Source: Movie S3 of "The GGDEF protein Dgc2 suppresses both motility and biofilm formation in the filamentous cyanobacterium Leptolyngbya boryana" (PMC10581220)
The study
The authors study dgc2, a gene encoding a protein with a GGDEF domain (the catalytic domain of enzymes that make the signalling molecule c-di-GMP). They compare strains with and without a working dgc2 gene, looking at single filaments, colonies on agar and growth in liquid.

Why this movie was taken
It records populations of filaments on BG-11 solid medium at low magnification (1.25x objective). Four greyscale panels: A (top left), dgc2−, a spontaneous mutant with a transposon inserted in dgc2; B (top right), C (bottom left) and D (bottom right), Δdgc2 #1, #2 and #3, in which dgc2 was replaced by a kanamycin resistance gene. There is no wild-type panel, and no fluorescent marker is mentioned. Scale bars 1 mm. The clock, printed in panel B, runs from 00 hr 00 min to about 16 hr 38 min; whether it applies to all panels is not stated. Colony age at the start is not given for this movie.

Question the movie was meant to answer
How are filaments of these strains distributed on the solid surface, and what, if anything, changes over time?

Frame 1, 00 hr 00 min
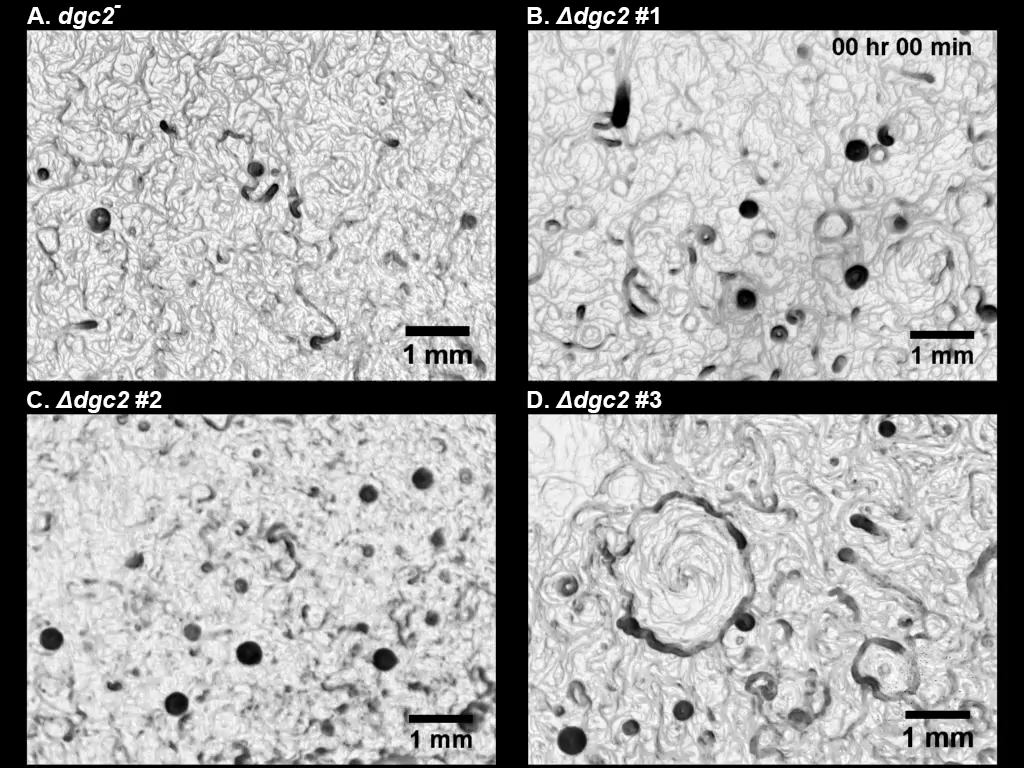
Each *L. boryana* filament is a chain of photosynthetic cells joined end to end, so the chain can only move, bend or turn as a unit. In other filamentous cyanobacteria, filaments glide along their long axis, often using type IV pili and secreted slime, and side-by-side contact aligns them into bundles. In many bacteria, high c-di-GMP favours a sessile life and low c-di-GMP favours motility. Dgc2 has a GGDEF domain, so it may make this signal. The experiment asks how populations lacking intact dgc2 arrange themselves on agar, and whether that arrangement changes.

All four populations are already unevenly organised. Filaments form a thin meshwork of curving strands, while others are packed into dense, dark bodies where more pigmented cells overlap. Many of these are compact discs up to roughly 0.4 mm across. Others are rings, crescents or elongated clusters, including one in Δdgc2 #1 with a fading tail. In Δdgc2 #3, filaments curve into a spiral about 2 mm wide, bounded by a thick bundle. The dgc2− field is mostly fine meshwork with smaller clusters.

Coiling and tails suggest that gliding filaments built these forms, but a still frame cannot show motion. Without wild type, the pattern cannot be attributed to dgc2 loss here.

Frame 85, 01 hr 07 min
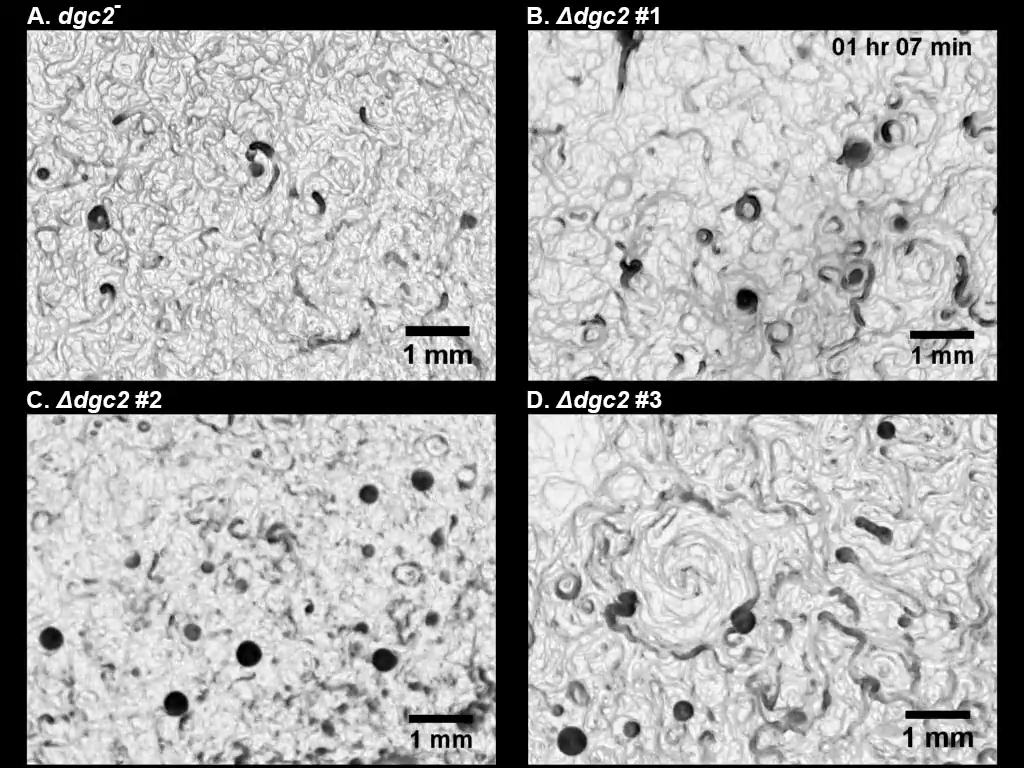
Filaments in all four populations are gliding and reorganising their bundles, which supports the earlier guess that movement builds these forms. In dgc2−, comet-like bundles travel several tenths of a millimetre; one hooks into a curl and another wraps around a stationary disc. In Δdgc2 #1, a crescent circulates clockwise around a small ring, one disc hollows into a ring, and another thins as strands stream out. The large tailed bundle there withdraws in the direction its tail had pointed, leaving a new trail behind, consistent with reversal.

The thick bundle around the Δdgc2 #3 spiral breaks up: one part slides clockwise along the rim and reaches a small disc already sitting there, others become looser strands and clumps, and the spiral core persists. Large discs in Δdgc2 #2 hold their positions, although small rings appear nearby. A disc that holds its place is not necessarily at rest: in the paper's close-up of one Δdgc2 #1 disc over this hour, its filaments circle clockwise.

If the clock applies throughout, an hour is too short for growth to explain this. Contact and slime probably keep filaments together, and discs disperse when filaments escape. Intact dgc2 is not required for this movement; in the paper's single-filament movie, wild-type filaments instead stay where they lie for 20 minutes.

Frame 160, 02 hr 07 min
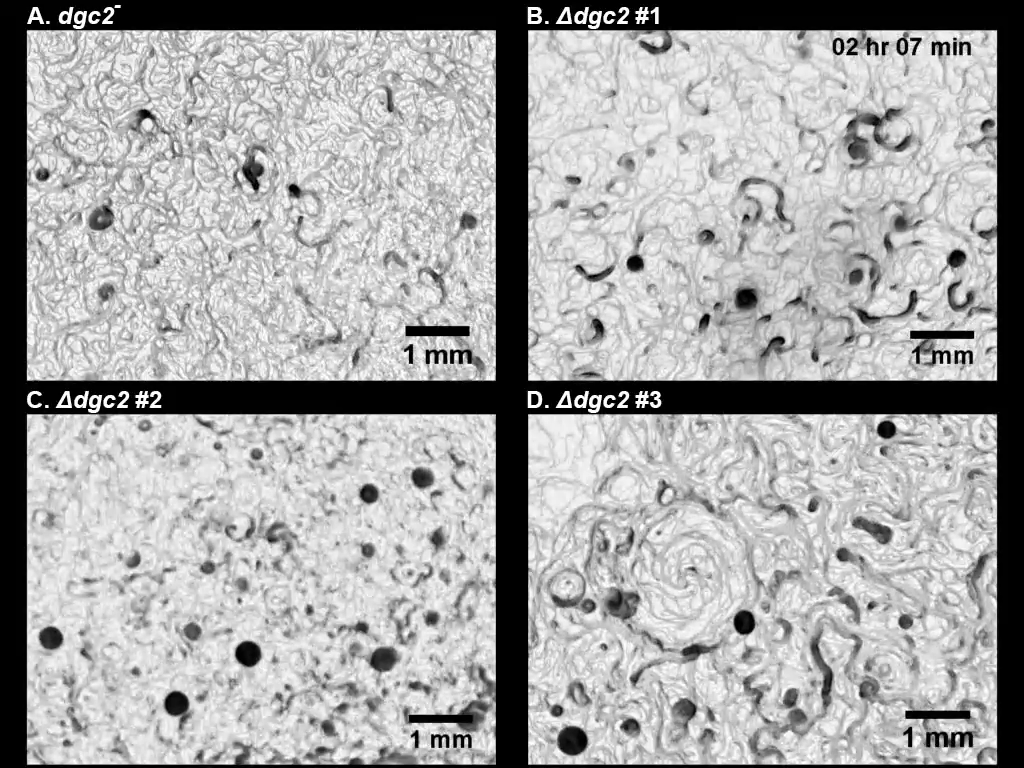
Gliding filaments are switching between circling and travelling, so discs, rings and comet-like bundles look like interchangeable states. In Δdgc2 #1, a ring unwinds: a bundle peels off its rim and arcs away, leaving a faint loop. The large disc nearby sheds a curved bundle and shrinks. The opposite also happens: an elongated bundle separates into a compact disc and a curved fragment. Another bundle's front advances roughly 1 mm in the hour (about 0.3 µm/s), plausible for gliding.

In Δdgc2 #3, the small disc on the spiral's rim takes in the bundle that had reached it and rounds up again, wider than before (about 0.34 mm against 0.29 mm), so discs can grow by capturing travelling filaments. A rim clump on the other side loosens; the spiral persists. In dgc2−, a comet closes into a ring and a tight curl spreads into a paler disc. The large Δdgc2 #2 discs stay put, although one softens at its edge.

Probably, a bundle whose leading filaments meet its own trail keeps circling and packs tighter; filaments that reverse or turn outward escape and pull neighbours along. Self-following of this kind turns comets into rotating discs in the filamentous cyanobacterium Pseudanabaena (PMC8365994), but individual filaments are not resolved here.

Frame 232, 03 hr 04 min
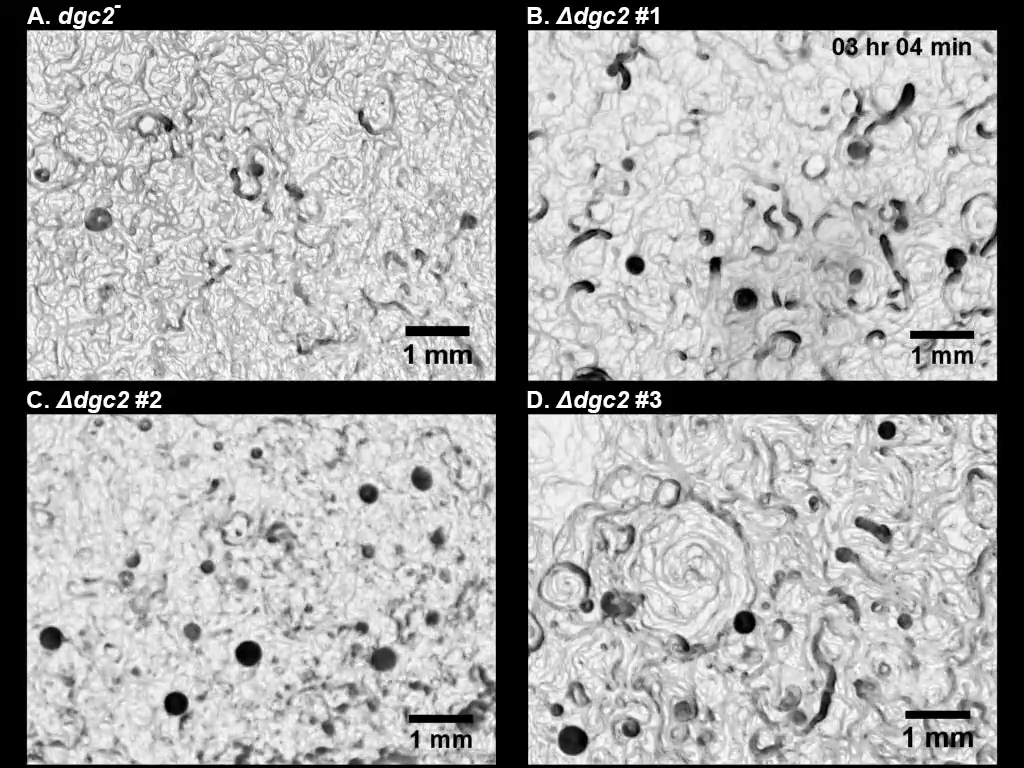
Gliding bundles are still alternating between travelling and circling, while compact discs mostly hold their places. In Δdgc2 #1, the crescents beside a large disc gather into a thick comet that heads away, leaving the disc behind. Another comet runs almost straight for about 0.9 mm (roughly 0.27 µm/s), dense at its front with a fading wake. Two more swing through clockwise arcs, and a hooked bundle winds round into a ring. That closure supports self-following, but the centre stays open, so circling need not immediately pack filaments into a disc. A long arched bundle there folds into serpentine pieces, possibly because its front slows while filaments behind keep pushing.

In dgc2−, a short bundle opens into a loop while a small disc and a curved bundle fade into the meshwork. Beside the Δdgc2 #3 spiral, a dense arc runs clockwise through about two thirds of a turn around a ring, so rings that look stationary carry circling filaments. The spiral itself persists, although its lower rim bundle curls up. Large Δdgc2 #2 discs barely change, so net movement varies even among the three deletion strains; perhaps filament density or history contributes.

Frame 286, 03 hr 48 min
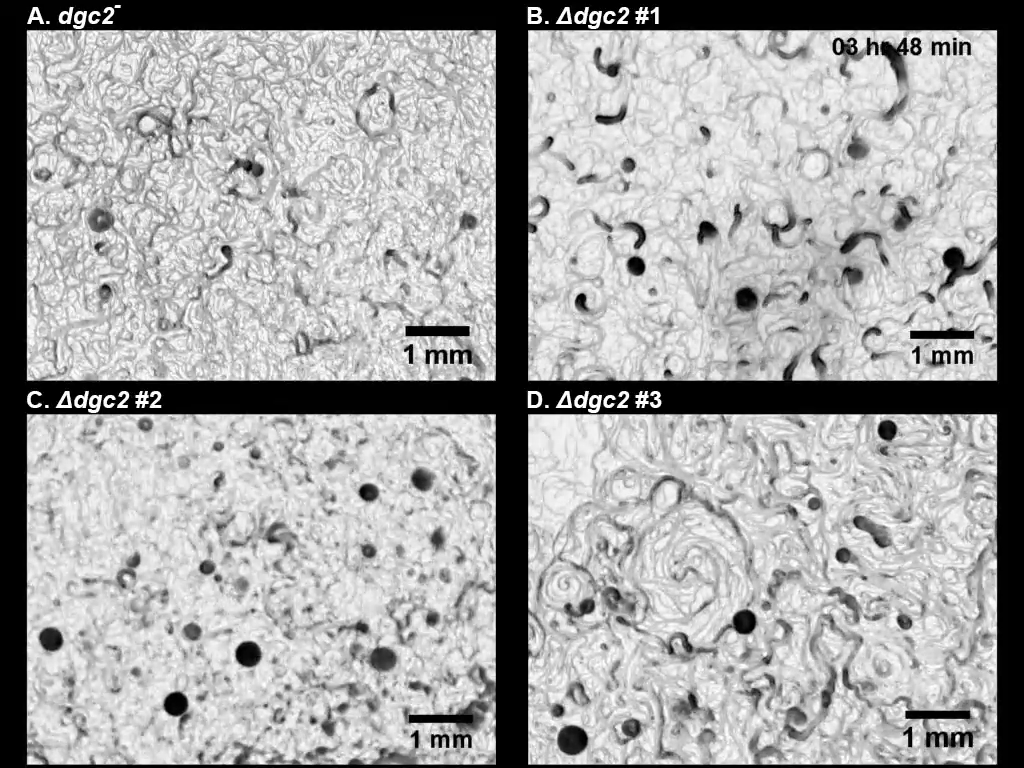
Gliding bundles in Δdgc2 #1 are now meeting as well as circling, and their encounters end in different ways. The comet that had been running straight drives into a small dense body, merges with it and nearly stops, leaving a compact clump. Collision may therefore seed a dense body without a bundle first closing on its own trail. The serpentine pieces nearby briefly join into a two-lobed loop, then open into hooks. A crescent travels clockwise around its ring and leaves, so circling is again reversible. Other bundles turn clockwise or counterclockwise, which argues against one fixed turning direction.

In Δdgc2 #3, a thick ring beside the spiral spreads into a looser coil, while the spiral keeps its outline but its core opens. In dgc2−, a crescent spreads more evenly around its loop. The large Δdgc2 #2 discs still hold; perhaps their filaments circulate or adhere too tightly to escape.

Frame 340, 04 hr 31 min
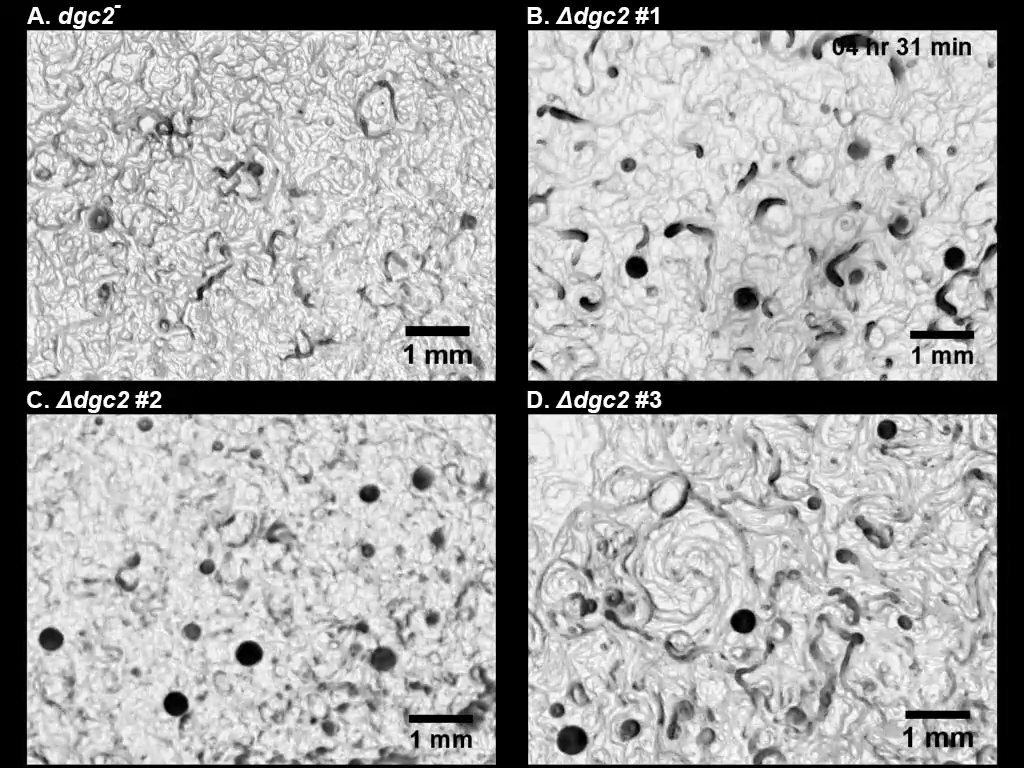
Gliding bundles in Δdgc2 #1 now both feed dense bodies and escape from them. A curved comet drives head-first into a stationary disc, and over about half an hour its tail drains in, leaving a faint strand outside and a round disc that has widened from about 0.27 to 0.33 mm, roughly half as much area again. Discs can therefore grow by capturing travelling filaments. In the paper's close-up of this disc, its filaments circle counterclockwise before and after the comet arrives, at about 0.2–0.3 µm/s, the same pace at which comets glide; so the newcomers probably align with circling filaments and join them. By contrast, the clump formed by the earlier collision reopens and sends out a new comet, so that merger was temporary and did not seed a lasting body. Nearby, a crescent travels about half a turn clockwise around its ring, at roughly 0.25 µm/s, while a thick bundle bends around a smaller disc without merging.

In dgc2−, a paired dense body partly unwinds into a zigzag bundle. In Δdgc2 #3, an elongated clump opens into a loop and the spiral persists. The large Δdgc2 #2 discs hold, so capture and release still leave some aggregates stable.

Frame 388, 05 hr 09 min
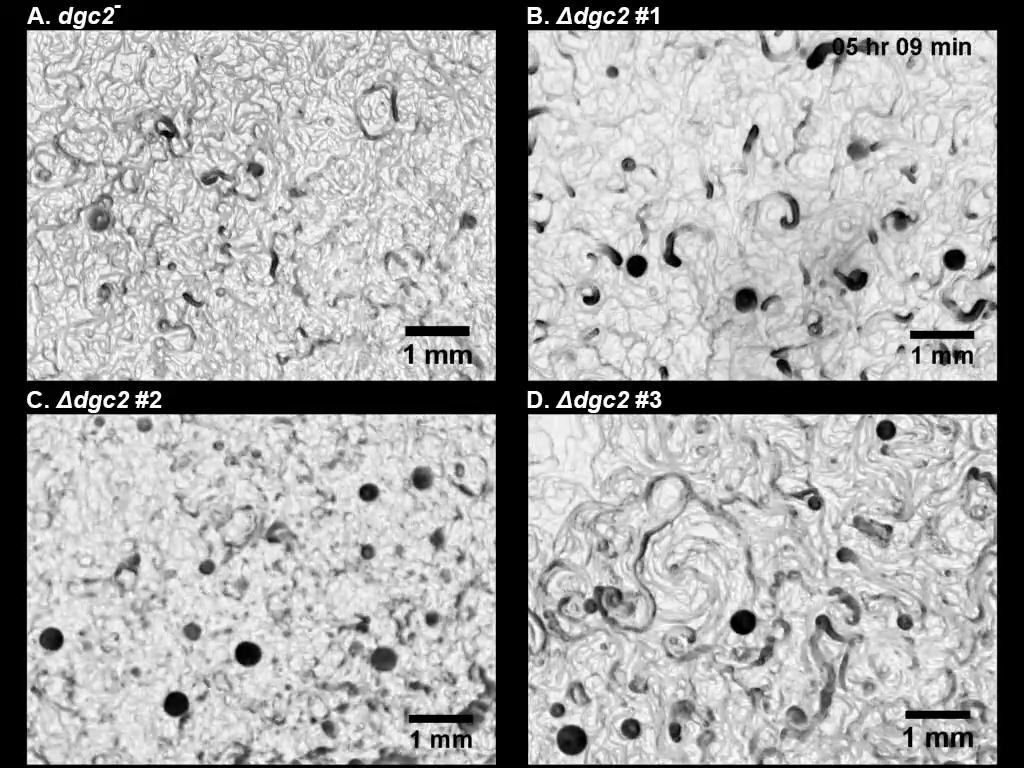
Gliding bundles in Δdgc2 #1 are again being captured by dense bodies. A short bundle touching a large disc drains into it over roughly half an hour, leaving a faint strand and no obvious increase in disc size; probably it adds too few filaments to show. A second comet approaches the same disc at about 0.3 µm/s and is just reaching it, so its fate is open. The thick bundle that had bent around a smaller disc without merging now sweeps round it and joins it, forming one darker body with a hooked tail. Wrapping can thus precede capture, perhaps because curved side-by-side contact steers filaments into the disc.

Nearby, one crescent continues clockwise around its ring, then hooks inward, while another comet bends counterclockwise. The serpentine pieces break into shorter bundles and a small ring.

In dgc2−, the zigzag bundle contracts into a short, thick one, and a dense segment moves clockwise around a large loop. The Δdgc2 #3 spiral persists as its rim bundles rearrange; the large Δdgc2 #2 discs still hold.

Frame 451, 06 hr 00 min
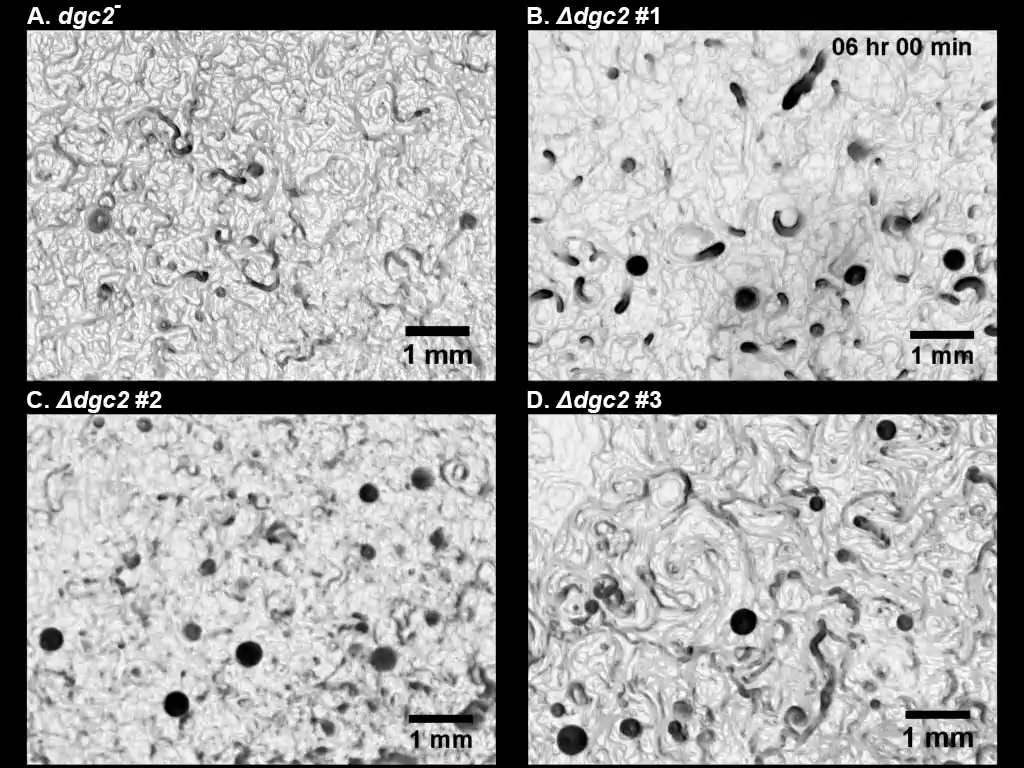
Circling in Δdgc2 #1 is again loosening as readily as it tightens, and contact with a disc does not guarantee capture. The comet whose fate was open skirts the large disc and glides away below it, leaving the disc about the same size. Perhaps its filaments stayed aligned with one another instead of joining those in the disc. By contrast, the hooked tail of the neighbouring merged body drains inward, leaving a rounder, compact disc.

A hooked bundle coils into a small ring within about 20 minutes, but the ring then widens and thins on one side into a crescent. Self-following can therefore close a loop without packing it, probably when filaments drift outward. The thick comet near the top travels at roughly 0.25 µm/s.

In dgc2−, a curl unwinds into a long bundle and the large loop opens. In Δdgc2 #3, the spiral's left boundary disperses while a nearby mass divides into small round bodies. The large Δdgc2 #2 discs hold, although a small ring becomes clearer beside one.

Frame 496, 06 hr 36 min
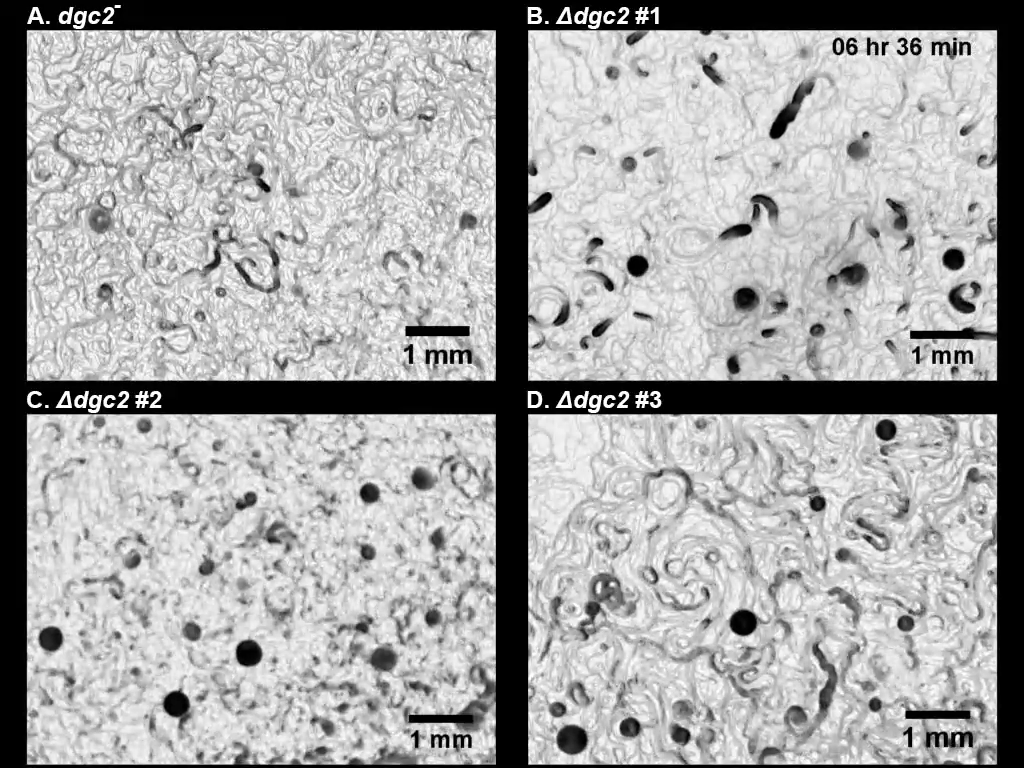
Gliding bundles in Δdgc2 #1 can now be seen reversing the direction in which they turn. The crescent that had widened around its ring leaves it clockwise, straightens within about 15 minutes, then bends counterclockwise into an arch and meets a smaller bundle. Turning direction is therefore not fixed even within one bundle; probably it depends on the tracks and neighbours its leading filaments meet. One crescent near the left edge keeps circling clockwise while another at the right circles counterclockwise, and the thick comet advances at about 0.2 µm/s.

The disc that had rounded up after absorbing its tail becomes paler and more diffuse as small bundles reach its edge. Capture is thus not a one-way route to compaction; perhaps the newcomers disturb its circulation, but it could be loosening on its own.

In dgc2−, a short bundle slides past a small disc without being taken in. In Δdgc2 #3, the small round bodies regroup into a lobed cluster, and the spiral's core breaks up into several small curls while its outer turns hold. The large Δdgc2 #2 discs hold, and filaments begin to pack into a new dark body among them.

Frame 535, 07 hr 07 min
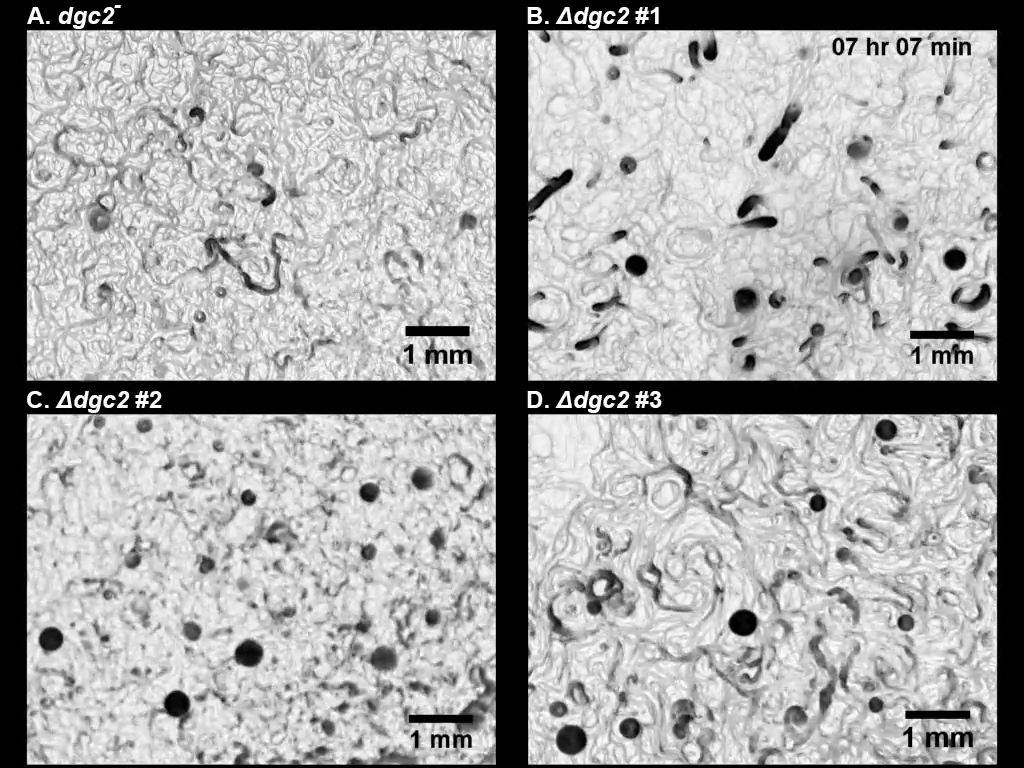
A disc in Δdgc2 #1 is now coming apart, which resolves what the paler, looser body was doing: bundles leave its rim over about half an hour, and only a small curled core remains. An aggregate built by capture can thus give its filaments back, probably once enough of them glide outward together.

Contact elsewhere has mixed results. The counterclockwise arch tightens into a thick hook while the bundle it met glides beneath it, and the two lie side by side without clearly merging. Near a stable disc, a curved bundle swings clockwise into a short bundle and they join as a branched group. A crescent continues clockwise round its ring while another on the opposite side circles counterclockwise, and the thick comet advances at about 0.2 µm/s, so gliding has not slowed appreciably.

In dgc2−, the loop opens into a V-shaped bundle while a straight one curls up. In Δdgc2 #3, the thick lower bundle frays and the lobed cluster opens into rings; the spiral's outer turns still curve round a broken-up core. The large Δdgc2 #2 discs hold, and the new dark body among them compacts into a disc about 0.2 mm across.

